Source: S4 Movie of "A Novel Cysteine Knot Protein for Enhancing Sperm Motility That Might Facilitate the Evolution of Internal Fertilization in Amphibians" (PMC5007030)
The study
The authors look for the gene encoding sperm motility-initiating substance (SMIS), an egg jelly protein of the newt Cynops pyrrhogaster, which fertilizes internally. They make short synthetic peptides from its sequence and test them on sperm of the newt and of frogs and toads with different ways of reproducing.

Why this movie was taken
It records sperm of the toad Bufo japonicus, an external fertilizer, treated with one of these peptides. Sperm taken from the testis are suspended in 10-fold-diluted modified Steinberg's salt solution (hypotonic) containing 10 mM P3, a peptide from the C-terminal part of the second loop of the protein's cysteine knot. There is one panel, in grey levels, with no fluorescent marker; sperm appear bright on a dark background. The methods give a phase-contrast microscope with a 10x or 20x objective and a high-speed digital camera. The frame interval, scale and time after mixing are not given for this movie. No untreated sperm are shown alongside.

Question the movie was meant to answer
How do B. japonicus sperm move, and how do their flagella beat, in hypotonic solution containing the P3 peptide?

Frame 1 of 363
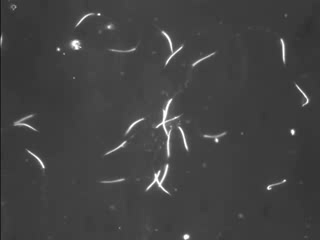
These are testicular sperm of *Bufo japonicus*, a toad that sheds its gametes into fresh water. In toad sperm generally, a long, slender head carries the condensed nucleus and acrosome. Behind it, dynein motors slide the microtubules of the axoneme, and the tail bends along an undulating membrane supported by an axial rod. In anurans that fertilize externally, sperm are typically immotile at the osmolality of the testis, and the change in osmolality on release triggers beating [PMC9526115]. The diluted saline imitates that trigger. The newt relies instead on SMIS in the egg jelly, so P3 asks whether a piece of this protein alters motility in a toad that normally starts swimming by hypotonic shock. With no untreated sperm alongside, the movie alone cannot separate the effect of P3 from that of low osmolality.

About twenty sperm lie scattered at varied angles, several crossing near the centre. The bright, gently curved rods are probably the dense heads. The flagella scatter far less light, and only a few can be followed, as faint threads about two or more head lengths long. Most cells look intact, though a few are hooked at one end, perhaps from bending or osmotic damage. A single frame cannot show whether any are beating or swimming.

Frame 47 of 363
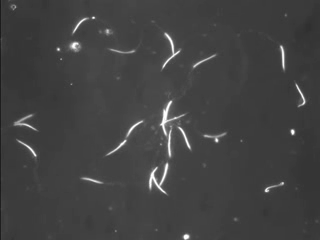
A few sperm are swimming head first, so their axonemes are generating thrust. The lone sperm low in the field advances nearly one head length, and the one near the left edge about half a head length, each with a faint flagellum trailing behind. Free particles drift slightly, but the left-edge sperm moves partly against that drift, so flow cannot explain its progress.

Beating is commoner than progress. The swimmer's head quivers about once every three frames, as a tail beating at that rate would make it do, and so does the head of a sperm just above the central group, whose wavy tail keeps changing shape although the cell gains almost no ground. A sperm left of the central group rocks its head back and forth while barely advancing, probably because its flagellum beats while the cell is held by the glass or a neighbour. One of the crossed sperm below also swings its head. The V-shaped pair, the bead-bearing sperm and several others hardly move. The population is thus mixed both in beating and in how well beating becomes progress, as would fit weak or uneven activation, adhesion or damage, and P3's contribution remains unresolved.

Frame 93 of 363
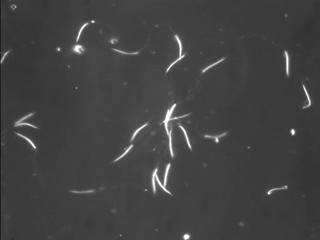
A minority of sperm gain ground, though more than these are beating. The lone sperm low in the field advances about half a head length, against the rightward drift of free particles. Its head tilts one way, then the other, and returns nearly level as it swims, while its bow flips from one side to the other and back. This slow swing lasts far longer than the quick quiver of the head, which recurs about every three frames and is the recoil from single tail beats. The slow yaw is therefore better explained by a curved head that gradually rolls, probably along a helical path.

The left-edge sperm again moves head first against the drift, closing on the V-shaped pair. Left of the central group, the lower sperm's head rocks through repeated swings but otherwise moves with the fluid, so its axoneme is active without useful propulsion. That weakens my suggestion that glass holds it; entanglement or a weak beat is likelier. The sperm above the central group also lashes its tail and quivers while merely drifting. Many others drift too, whereas the V-shaped pair and the bead-bearing sperm stay fixed, probably adhered. Another sperm enters at the left edge, apparently faster than the drift.

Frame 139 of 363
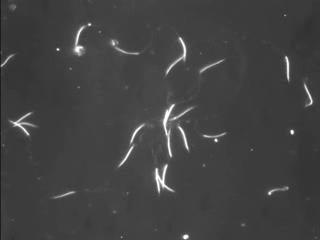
The lone sperm low in the field keeps swimming, carried about three-quarters of a head length against the drift by its beating tail. Its head tilts one way, levels and tilts the other way, and its bow reverses in the same interval. The yaw is thus a slow, alternating swing that takes many tail beats, as expected if the curved head rolls while it advances. A speck about two head lengths behind travels with it while other specks drift the opposite way. It is probably stuck to the flagellum, so the tail moves forward with the head.

The left-edge sperm advances about half a head length across the V-shaped pair, its wavy flagellum trailing. The pair barely shifts, which supports adhesion. Beside the central group, the lower sperm still swings its head repeatedly without swimming away, and a sperm within the cluster pivots, so beating there mostly turns cells. A sperm near the right edge creeps along its own axis, probably under weak propulsion. Progress remains uneven, and P3's share cannot be separated from that of hypotonicity.

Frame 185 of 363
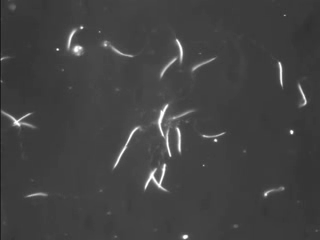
The same few axonemes remain productive, while most cells make no headway of their own even where their heads quiver with a beating tail. The fluid now carries unattached sperm and specks the other way, so the lone low sperm's advance of more than a head length is partly flow. Subtracting it leaves about three-quarters of a head length of self-propulsion, similar to before. Its head tilts to the opposite side, then returns nearly level, and its curvature reverses again, probably because the curved head rolls as the tail beats. The speck behind keeps pace, supporting attachment to the flagellum.

The left-edge sperm swims clear of most of the stationary V-shaped pair, moving across the drift. The right-side sperm again creeps along its axis. Beside the central group, the lower sperm rocks about twice without escaping, and a crossed sperm below swings steadily round near faint looping flagella, so beating still turns more than it propels. Motility is sustained but uneven; whether P3 or hypotonicity sustains it remains unresolved.

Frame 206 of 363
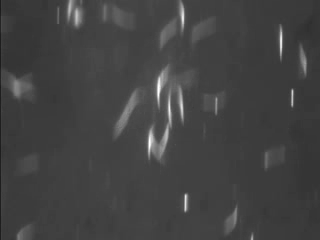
The most active axonemes keep beating until the observer moves the field. The lone low sperm advances about a third of a head length, or roughly a quarter after subtracting the drift, with its head tilting to one side. The speck behind keeps pace, again consistent with attachment to the tail. This is less than before, but the interval is shorter, so it does not show fatigue.

Beside the central group, the lower sperm swings its head away from its still neighbour and then partway back. The heads therefore pivot independently and are not rigidly joined, although entangled tails remain possible. Two overlapping central heads separate and close again, and the crossed sperm below turn without leaving. Beating there still produces mainly torque.

In the last frame every cell and stuck particle smears in one direction, which is a stage move. The sperm newly visible at the lower edge were brought into view by it and show no burst of swimming.

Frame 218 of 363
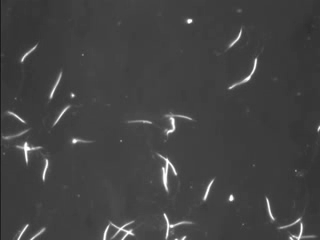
The observer is moving to a new group of sperm, so this interval says little about how the axonemes work. All cells and stuck particles shift together, stop briefly, then shift again. During the pause the lone swimmer is still visible with its head nearly level, but it has since left view, so its motility can no longer be followed.

In the new area, most sperm keep their spacing and orientation between the pause and the end of the move, so none makes a fast escape. A horizontal head gains roughly a tenth of its length on the nearby particles, too little to separate swimming from drift. A slender head near the left edge tilts slightly, perhaps from a tail beat.

Most heads here are smooth and gently curved, but one is sharply kinked in the same way at both moments. It is probably misshapen, perhaps from osmotic damage or handling, rather than caught mid-beat. The long curved body on the right may be two heads overlapping end to end.

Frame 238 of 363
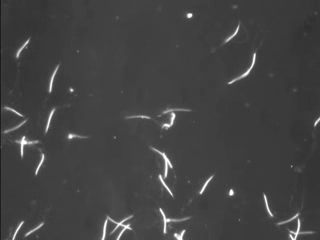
Propulsion is visible in the new group too, again in a minority. In the crowded middle, a head lying alongside its neighbour slides out lengthwise, turns by about 20°, and ends clear of most of the crossed pair, roughly half a head length further on than drift would carry it. Its axoneme can therefore overcome contact with other cells. A sperm toward the left edge advances by a similar amount, head first along its axis with a faint flagellum behind, turning steadily the same way throughout.

Its upper neighbour hardly gains ground, but its head, nearly straight at first, curves one way and then the other while its tilt swings by several degrees. This is probably a curved head rolling as the tail beats, as suggested for the lone swimmer. The horizontal head above the kinked one swings from one tilt to the other, whereas the kinked head stays kinked, supporting a fixed deformity.

Most other cells gain little ground beyond the residual field shift and fluid drift, so activation, or the thrust that comes from it, is still uneven, and P3's effect remains unseparated from hypotonicity.

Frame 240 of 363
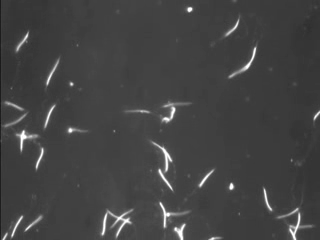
Nearly all the movement in this very short interval is the whole field shifting, since cells and stuck particles move together. The cells newly seen along the lower edge were brought in by that shift and did not swim there.

Once it is subtracted, a few axonemes still show. The left-side head that earlier reversed its curvature now straightens and tilts several degrees, its lower end swinging most, which fits a beating tail rocking or rolling a curved head. The sperm below it slips only about a twentieth of a head length along its axis, away from its faint flagellum, consistent with its earlier swimming but close to the measurement limit.

On the long curved body, the upper half changes angle and a bright junction appears between the halves, supporting two overlapping heads, at least one of them mobile. The kinked and crossed heads otherwise keep their arrangement, so nothing here suggests a change in motility.

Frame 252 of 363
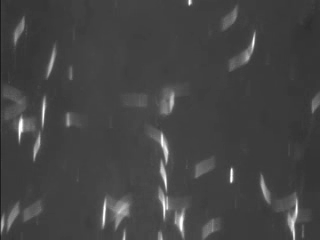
Several axonemes are turning their heads rather than carrying the cells away. The solitary sperm below and beside the central chain swings steadily one way by nearly 25°, a faint curved flagellum behind it, while its centre shifts little more than the free specks drift. The slowness and single direction suggest net torque from an asymmetrical beat. A force from the undulating membrane along one side of the tail could contribute, as could a partly held tail; the faint waveform cannot distinguish these. The head just below the overlapping central pair turns by about 10°, and the one above the kinked head tilts by several degrees.

On the left, the sperm that had been advancing gains roughly a third of a head length away from its flagellum, against the slight drift, and keeps turning the same way. Its swimming therefore persists along a curved path. The kinked head stays kinked.

At the end every cell and stuck particle streaks together in another stage move, so that displacement is not propulsion.

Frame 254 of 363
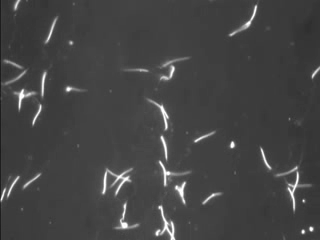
The axonemes cannot be seen to do anything here, because the stage is still moving: cells and particles shift by the same amount in the same direction, and the sperm newly visible along the lower edge were carried in rather than swimming there. No sperm measurably outpaces its neighbours, so this says nothing about whether beating has changed.

Once the field settles, the cells' condition can be read. The kinked head keeps its sharp bends through the move, which supports a fixed deformity. The upper-right body again shows a bright junction, as expected of two overlapping heads. Several sperm carry a bright bead at one end or at a crossing, and at least one arriving cell looks crumpled. The beads could be retained cytoplasm, a swollen or coiled tail, or adhering debris. Hypotonic damage is plausible for some, and might help explain why motility is so uneven, but these sperm were not followed from before dilution.

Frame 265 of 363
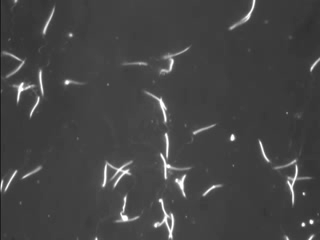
The axonemes are again turning and rolling heads more than driving cells forward, though a few sperm make modest headway. Measured against the stuck cells, which shift together with the stage, the left-side swimmer slides about a quarter of a head length further along its axis and turns roughly 10° the same way as before, so its curved path persists. In the central chain, one head also slips by nearly a fifth of its length alongside the crossed sperm below and turns about 10°. Its curve nearly straightens, while the head above the kinked one reverses its curvature. Both fit curved heads rolling as their tails beat.

The solitary sperm beside the chain beats fast enough for successive waves to be seen. A sharp bend forms just behind its head, moves down the tail as a fainter band over the next frame or two, and is replaced by a new bend about every third frame. Its axoneme is therefore driving repeated bending waves from head to tail tip, yet the head barely advances or turns. The tail may be partly held, or its waves too small to give useful thrust. The kinked head keeps its bends.

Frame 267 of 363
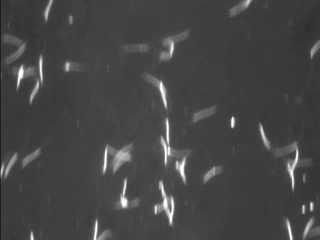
The sperm show no measurable propulsion or turning in this very short interval, because the stage is moving again. Heads, beads and loose specks all streak along the same direction by about the same length, and the sperm appearing along the lower edge were carried in rather than swimming there.

The crossed cells, the central chain and the kinked head keep their arrangement and angles. Any head swing over this time is therefore too small to show through the blur, which fits the slow turning seen earlier but does not mean that beating has stopped. The faint flagella, including the one whose bends were changing beside the chain, are smeared out, so axonemal activity cannot be judged. Nor does the crossed cells' staying together show that they adhere, since the stage carries slide and fluid together.

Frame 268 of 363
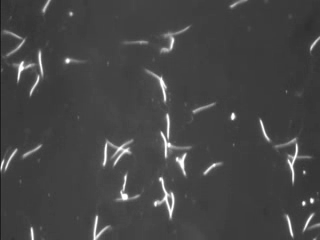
The sperm make no measurable progress over this single-frame step. Heads, beads and specks shift together as the stage settles, so the displacement is not swimming. The crossed cells, central chain and kinked head keep their angles, which fits the slow turning seen earlier, but the step is too short to show whether beating has slowed.

With the blur gone, the solitary sperm beside the chain again shows a faint flagellum bent sharply just behind the head. This resembles the bend seen three frames earlier, before the stage move. Since such bends had been renewed about every third frame, it is most likely the next beat caught at the same phase rather than one bend held in place, so the axoneme probably kept its rhythm through the blur.

Several cells in the newly visible lower area look abnormal. One head is jagged beside a large bright bead, and others in the branched clusters end in beads. Osmotic swelling, retained cytoplasm or coiled tails are possible causes, and such cells may contribute to the uneven motility, but their earlier history is unknown.

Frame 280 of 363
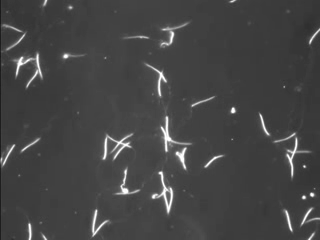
A few axonemes are driving heads lengthwise past their neighbours. In the central chain, the vertical head slides steadily further in among the crossed sperm, by about a quarter to a third of its length once the shared field shift is removed. Its faint tail probably trails behind, among the fine threads reaching up toward the overlapping pair. The lower head of that pair swings by about 15°, confirming that the two heads are separate.

On the left, the same swimmer as before advances by about another third of its length, and its tip overlaps the smaller curved sperm below, which does not swim and only turns slightly. The swimmer's former upper neighbour, which had rolled without advancing, is now cut off by the edge of the field. Propulsion is therefore sustained in this one cell, and the contact has not stopped it.

The solitary sperm's tail keeps renewing its sharp bend behind the head about every third frame, each bend giving way to a more drawn-out curve as it moves down the tail. The beat is regular, but the head makes no useful headway. The jagged and kinked heads stay deformed. P3's share remains unresolved.

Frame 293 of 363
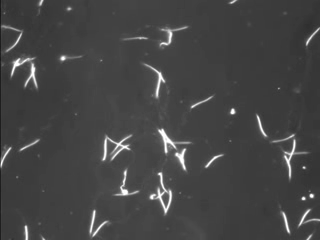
A few axonemes are still pushing heads past their neighbours. In the central chain, the vertical head slides nearly another half length down through the crossed sperm, well beyond the small shared field shift. It swings about 30° as it goes, mostly early on, then slows as its tip nears the beaded pair. The swing probably comes from the neighbour it slides along deflecting it, although an asymmetric beat could also contribute. A faint wavy thread lies behind its rear end, supporting the earlier guess that its tail trails upward and drives it.

On the left, the persistent swimmer advances about another third of its length and crosses the smaller curved sperm, which hardly moves. Neighbours in the same solution thus differ in thrust, so cell condition or attachment probably matters.

The solitary sperm's flagellum keeps bending in the same quick rhythm, but the head only tilts slightly. Its axoneme works without pause, so the failure to progress lies in how the waves are converted to thrust, or in something holding the tail, rather than in a silent motor. The deformed and beaded cells stay put.

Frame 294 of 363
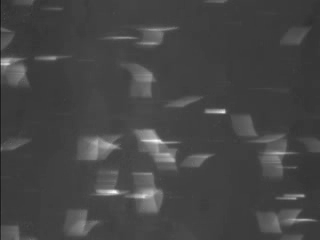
The sperm show no measurable swimming or turning in this single-frame step, because the stage is moving again. Heads, beads and loose specks all streak in the same direction by nearly a head length, and the sperm newly visible near the right edge was carried in rather than swimming there.

The streak runs roughly across the path of the vertical head in the central chain, so a large lengthwise slide by that cell would still show. Its ends stay level with the same neighbours, so it made no sudden escape. That fits its earlier slow progress, which would amount to only a few hundredths of a head length per frame, and does not mean that its axoneme has stopped.

The faint flagella, including that of the solitary sperm, are lost in the blur, so beating cannot be judged. The crossed and beaded cells keep their arrangement, but this brief shared shift does not test whether they adhere.

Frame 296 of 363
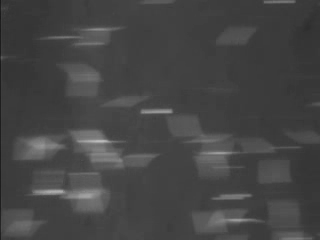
The sperm heads show no measurable swimming or turning here, because the stage is still moving. Heads, beads and specks all shift the same way by the same distance, so the cells newly visible near the right edge were carried in, and those lost at the left were carried out.

The blur does carry some information about the beat. Each streak begins about where the previous one ended, so light is collected through nearly the whole frame. The smears therefore trace head position almost continuously, and their nearly straight, level edges rule out large, fast swings across the direction of stage travel. That supports the slow yaw and turning described earlier, but a quiver of only a few degrees with each tail beat would not show. Because each exposure lasts nearly a full frame, a tail renewing its bends about every third frame should look sharp where the bend pauses and smeared where it travels, as the solitary sperm's tail did.

The flagella themselves are lost, so beating in this interval, and P3's part in it, cannot be judged.

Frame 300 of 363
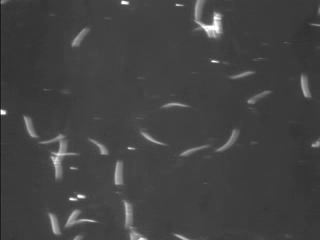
The sperm show no measurable propulsion over these few frames, because the stage is still carrying cells, beads and specks together. Their shared streaks shorten as the stage slows. The central chain and the solitary sperm have left view, so their axonemes can no longer be followed. The crossed group now on the left, with its pair of beads, is the one that had lain at the right edge before the move; the others were carried in. The newcomers that can be matched through the blur keep their angles and spacing, so none makes a fast swing or escape.

This group is less crowded, and many heads lie singly as smooth, gentle arcs, which suggests that fewer cells are entangled or badly deformed. Some arcs bow in opposite directions, as expected of similarly curved heads lying at different roll angles. A few still cross on the left, and the bright, angular mass near the top is probably a knot of crossed heads. Residual blur hides the flagella, so whether these freer cells swim better, and what P3 contributes, cannot yet be judged.

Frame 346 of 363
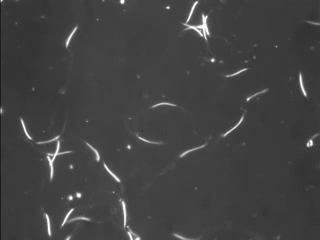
Now that the field has settled, these less crowded sperm prove to be mostly beating, yet few get anywhere. At least ten heads quiver rhythmically, about once every two and a half to three and a half frames, each cell at its own rate, although most hold position or only drift. Their axonemes are thus active, and what they lack is progress. The clearest case lies just below the facing pair. Its tail forms a bend behind the head about every third frame, but the head stays put while free specks drift past, so the cell is probably held or only just matches the flow. The facing pair's tails curve into a near-ring whose outline barely changes. The upper head trembles only about every six frames, and the lower shows no clear beat.

A few cells do gain ground. Right of the ring, one head advances by about half its length against the drift, while its curve reverses and then partly returns, probably because the cell rolls as its tail beats. The single head above the lower chain swings by about 50° and then back by some 10°, its tail-side end moving least, so its beat yields torque without progress. The hooked head above it creeps about a quarter length despite its bend. At the right edge, a beaded loop begins to open and close partway through the interval, roughly every five frames. P3's share remains unresolved.

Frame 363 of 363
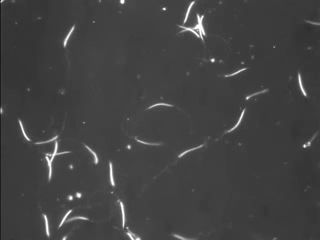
The active axonemes keep working to the end of the movie, though most beating cells still go nowhere. The single head above the lower chain swings about 35° one way, fastest around the middle of the interval, then slowing, with a quick quiver superimposed. Its bow deepens and relaxes while its centre stays nearly in place, again suggesting an asymmetrical beat, or a held tail, that turns and rolls the cell without useful thrust.

Right of the ring, the swimmer gains about a quarter of its length against the drift, trailing a faint flagellum as its head becomes more strongly curved. The sperm just below the ring goes on beating in place. The ring-forming pair keeps its curved flagella nearly unchanged. At the right edge, the beaded loop opens into a straighter profile and closes again several times, about every five frames. This rhythm looks like a beating cell turning or flexing its coiled end, rather than a coil that has come undone.

Overall, these toad sperm show regular beating with slow, uneven progress and more turning than travel. Without untreated sperm, the movie cannot say whether P3 promotes, limits or leaves unchanged the response to hypotonicity.

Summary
Toad sperm swim when axonemal dynein bends the tail and pushes a long, curved head forward. In externally fertilizing anurans, the change in osmolality at spawning normally triggers this [PMC9526115]. Here, in hypotonic saline with P3, many sperm beat but only a minority travelled. In the first field (frames 1–206), a lone sperm swam head first with slow yaw, often against the drift, and a left-edge sperm advanced past a V-shaped pair. Others rocked or quivered without leaving. After a stage move, the second field (218–293) showed the same mixture. One head slid out from its neighbour and on through the crossed sperm below, and one left-side sperm swam throughout, along a curved path at first, finally crossing another cell. A solitary sperm sent bends down its tail about every third frame with little headway. In the third, less crowded field (300–363), most heads quivered with their beats, yet one sperm advanced slowly, another mainly turned, one beat in place, and a pair kept nearly still, curved tails. Shared shifts at 204–218, 238–241, 251–255, 264–269 and 294–301 were stage moves. Activity persisted to the end, with no clear trend, though different cells were sampled.

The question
The movie answers partly. In hypotonic solution with P3, a few sperm progress slowly head first, with yaw, curved paths and probable rolling (frames 1–206, 218–293, 303–363). More of the visible activity turns, rocks or quivers heads in place. Flagella form a bend behind the head that travels down the tail and, in most cells that could be measured, recurs every two and a half to three and a half frames (clearest at 255–293 and 303–363). A few cells move more slowly, about every five or six frames, and some show no beat. The tails are too faint for full waveform or undulating-membrane motion to be read. Without a time scale, speeds and beat rates cannot be given per second. Without untreated sperm, P3's effect cannot be separated from hypotonicity.

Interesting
1. Heads reverse their curvature while their tilt swings slowly. The cycle lasts about 60 frames in the lone swimmer, about 25 in a sperm that stayed in place (218–265) and about 50 in the late swimmer, so each spans many tail beats. The curved head probably rolls as the tail beats, perhaps with help from the undulating membrane. I am fairly sure, because tilt and curvature alternate in step, though slow flexing could look alike. High-magnification, high-speed imaging with a bead fixed to one side of the head would decide.

2. Beating and progress are poorly linked. The solitary sperm (255–293) and one below the ring (303–363) beat about every third frame with almost no headway, while others moved with a similar rhythm. The beat is clear, the cause uncertain: held tails, small waves or poor use of the undulating membrane could all waste thrust. Tracking isolated sperm on non-stick glass, with and without P3, would separate these.

3. A few cells keep a different rhythm. A beaded loop at the right edge began to open and close about every five frames from around frame 318, and the upper ring-forming head trembled about every six frames while its tail stayed curved. This may mean weak dynein drive, calcium-dependent asymmetry or a coiled tail that resists bending. I am unsure. Calcium imaging, and reactivating demembranated sperm with ATP at set calcium levels, would test it.

